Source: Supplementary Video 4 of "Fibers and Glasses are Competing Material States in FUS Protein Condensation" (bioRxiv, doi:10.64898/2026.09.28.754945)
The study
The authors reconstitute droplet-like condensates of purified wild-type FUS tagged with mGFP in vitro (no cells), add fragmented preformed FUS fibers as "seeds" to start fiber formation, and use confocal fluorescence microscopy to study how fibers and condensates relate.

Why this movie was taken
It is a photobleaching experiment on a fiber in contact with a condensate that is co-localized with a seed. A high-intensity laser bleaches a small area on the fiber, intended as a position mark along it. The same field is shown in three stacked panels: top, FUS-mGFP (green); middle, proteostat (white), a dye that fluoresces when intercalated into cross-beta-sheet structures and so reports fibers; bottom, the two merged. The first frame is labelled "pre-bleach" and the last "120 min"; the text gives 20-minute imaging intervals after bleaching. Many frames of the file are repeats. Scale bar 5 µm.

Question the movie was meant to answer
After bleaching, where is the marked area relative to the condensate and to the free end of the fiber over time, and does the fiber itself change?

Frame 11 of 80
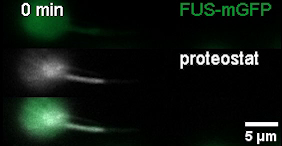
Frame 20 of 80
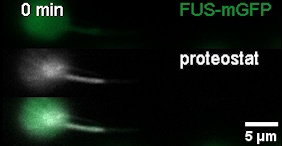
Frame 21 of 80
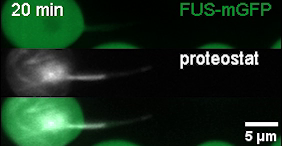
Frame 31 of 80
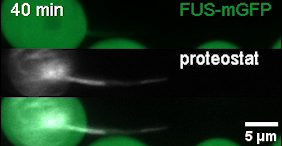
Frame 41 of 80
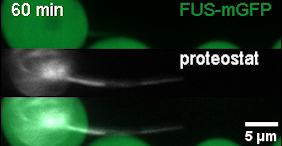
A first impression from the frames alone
Fiber lengthens only at its free tip, at a constant rate, while the tip moves steadily away from its condensate. Seen: the mark's inner edge stays about 8 µm from the seed while the segment beyond the mark gains about 2.4 µm in every 20 min interval. The tip goes from about 12 to 21 µm outside the condensate between 40 and 120 min without slowing. Inference: the condensate anchors the fiber but does not feed it by insertion at its surface. Supply along the shaft should fall as the shaft lengthens, so growth is probably fed by dilute FUS or limited by attachment at the tip. The surrounding droplets may buffer the dilute phase.

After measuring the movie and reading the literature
FUS fiber grows steadily from its free end
In one fiber rooted in a FUS droplet, the outer end lengthened by about 2.5 micrometres every 20 minutes for 100 minutes while a bleached mark stayed put, which is mostly what the authors already report; why the pace is steady was not tested.

Two needed tests are missing. Tip speed was not measured at different dilute FUS concentrations, nor over a range of distances from droplets. Why growth is steady is therefore untested.

What is seen comes from one fiber. A seed in a FUS condensate sends a fiber into the solution; its outer part was bleached as a mark. The file holds eight distinct images. Between 20 and 120 min the length from the inner mark edge to the tip grows from 7.5 to 20.0 µm, 2.49 ± 0.04 µm per interval without significant curvature. Both mark edges and the seed stay within a pixel or two, so new length is not inserted at the base or within the mark. Including the dim 0 min image makes the curve bend slightly downward (2.1-2.6 standard errors), so I claim steadiness only from 20 min on.

The tip goes from about 12 to 22 µm outside its parent condensate, but it is not leaving condensates: the nearest visible droplet is 5.3 µm away at first and 3.2 µm at the end. This narrows the reader's point. Only distance from the parent grew.

Length is added at the tip; signal is not added only there. Older new shaft brightens threefold while the unbleached base changes by about 10%, and gains on it equal or exceed those beyond the old tip. Late levelling of dye and GFP fits dye saturation as well as thickening. The mark also brightens, so 'permanently dark' does not describe this display, although its edges remain usable.

Repeats are thin. No other opened movie has a mark. In Video 3, 1 of 4 lines tracked cleanly: 0.162 ± 0.004 µm/min for 70 min from a bead. In Video 1, 2 of 4 tracks were usable and lengthened with uneven steps, one slowing at the end and one speeding up. Constant rate is thus shown for two fibers in two movies, not for FUS fibers in general.

Anchoring without insertion is shown for this fiber, and dilute supply is well supported by the paper's other experiments. Attachment limitation is not: diffusion to a small tip also gives constant speed, and with the paper's parameters and an assumed 0.1 µm tip the ceiling is about 4 nm/s against 2.1 measured.

The paper shows this fiber in Fig. 2d and states the fixed mark, tip growth and dilute recruitment. I found no tip speed in Figs 1-4 or the text read; Extended Data could not be opened. Constant single-fibril growth is known for PrP, and dilute-phase elongation near hnRNPA1 condensates is described. What remains is a rate for one fiber.

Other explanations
1) Insertion at the condensate surface: excluded for this fiber, inner edge moved at most about 0.3 µm while about 12.5 µm was added. 2%. 2) Parent-condensate protein travelling along the shaft: steady speed with growing length argues against a supply limited by shaft length; a non-limiting supply is not excluded; the bead fiber shows it is not required. 8%. 3) An existing fiber coming into focus or being pulled out: near-equal steps and fixed mark argue against. 3%. 4) Local supply from close neighbouring droplets rather than bulk dilute phase: compatible, tip 3-5 µm from one throughout; it still passes through the dilute phase. Not separated from the best reading. 5) Diffusion- or attachment-limited tip: undecided. 6) Thickening behind the tip in addition to tip growth: signal added on already-grown new shaft against beyond the old tip is 180/181, 260/194, 382/279, 327/215, 297/236, and GFP there rises 1.3 to about 6. Against: the proteostat at x 142-152 levels off (44.0 to 44.8), GFP falls slightly at the end (6.3 to 5.8), and gains in the mark fall from 297 to 58, as saturating dye uptake would give. Thickening 55%, dye uptake, focus or display 45%.

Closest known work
Nearest is the source preprint itself (opened): same fiber, same fixed mark, tip growth and dilute supply; left as new is only the measured rate and its steadiness in one fiber. Nearest other: PMC13684751 (passages opened): A1-LCD fibrils extend into the dilute phase from multi-component condensates, model elongation draws on dilute monomer supplied by efflux; I saw no marked fiber or tip speed in those passages. PMC10533390 (passages opened): hnRNPA1 LCD; proposes that fibrils grow from condensates by taking monomers from the dilute phase or from dissolving smaller droplets. PMC10100569 (passages opened): single PrP fibrils grow at mostly constant pause-free rates, directionally, with stalls; no condensates, and its RML-seeded fibrils grow far more slowly (0.4-1.7 nm/min). PMC10183042 (passages opened): FUS nanofibrils below the phase-separation threshold; no tip rate.

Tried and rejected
First ridge tracer lost the fiber and hit the caption text, though its mark-edge and seed positions are used; tips come from a minimum-cost path. Threshold-10 tip at 20 min failed and was not used. Automated angular tracking of bead fibers failed through overlap; 3 of 4 line traces in Video 3 were unusable: A jumped back, B stayed near its start, D stalled and hit the end of its line. In Video 1 the tracks 'right' (last step 3.8) and 'down' (length falls) jumped between fibers; the 2 kept give 0.084 ± 0.007 and 0.068 ± 0.008 µm/min (threshold 5), with steps 1.7, 1.3, 1.4, 2.7 and 0.8, 2.1, 1.6, 0.5 µm, so Video 1 does not confirm a constant rate. My earlier statement that its fibers do not slow is withdrawn. GFP in the mark was rejected because a droplet lies beside it.

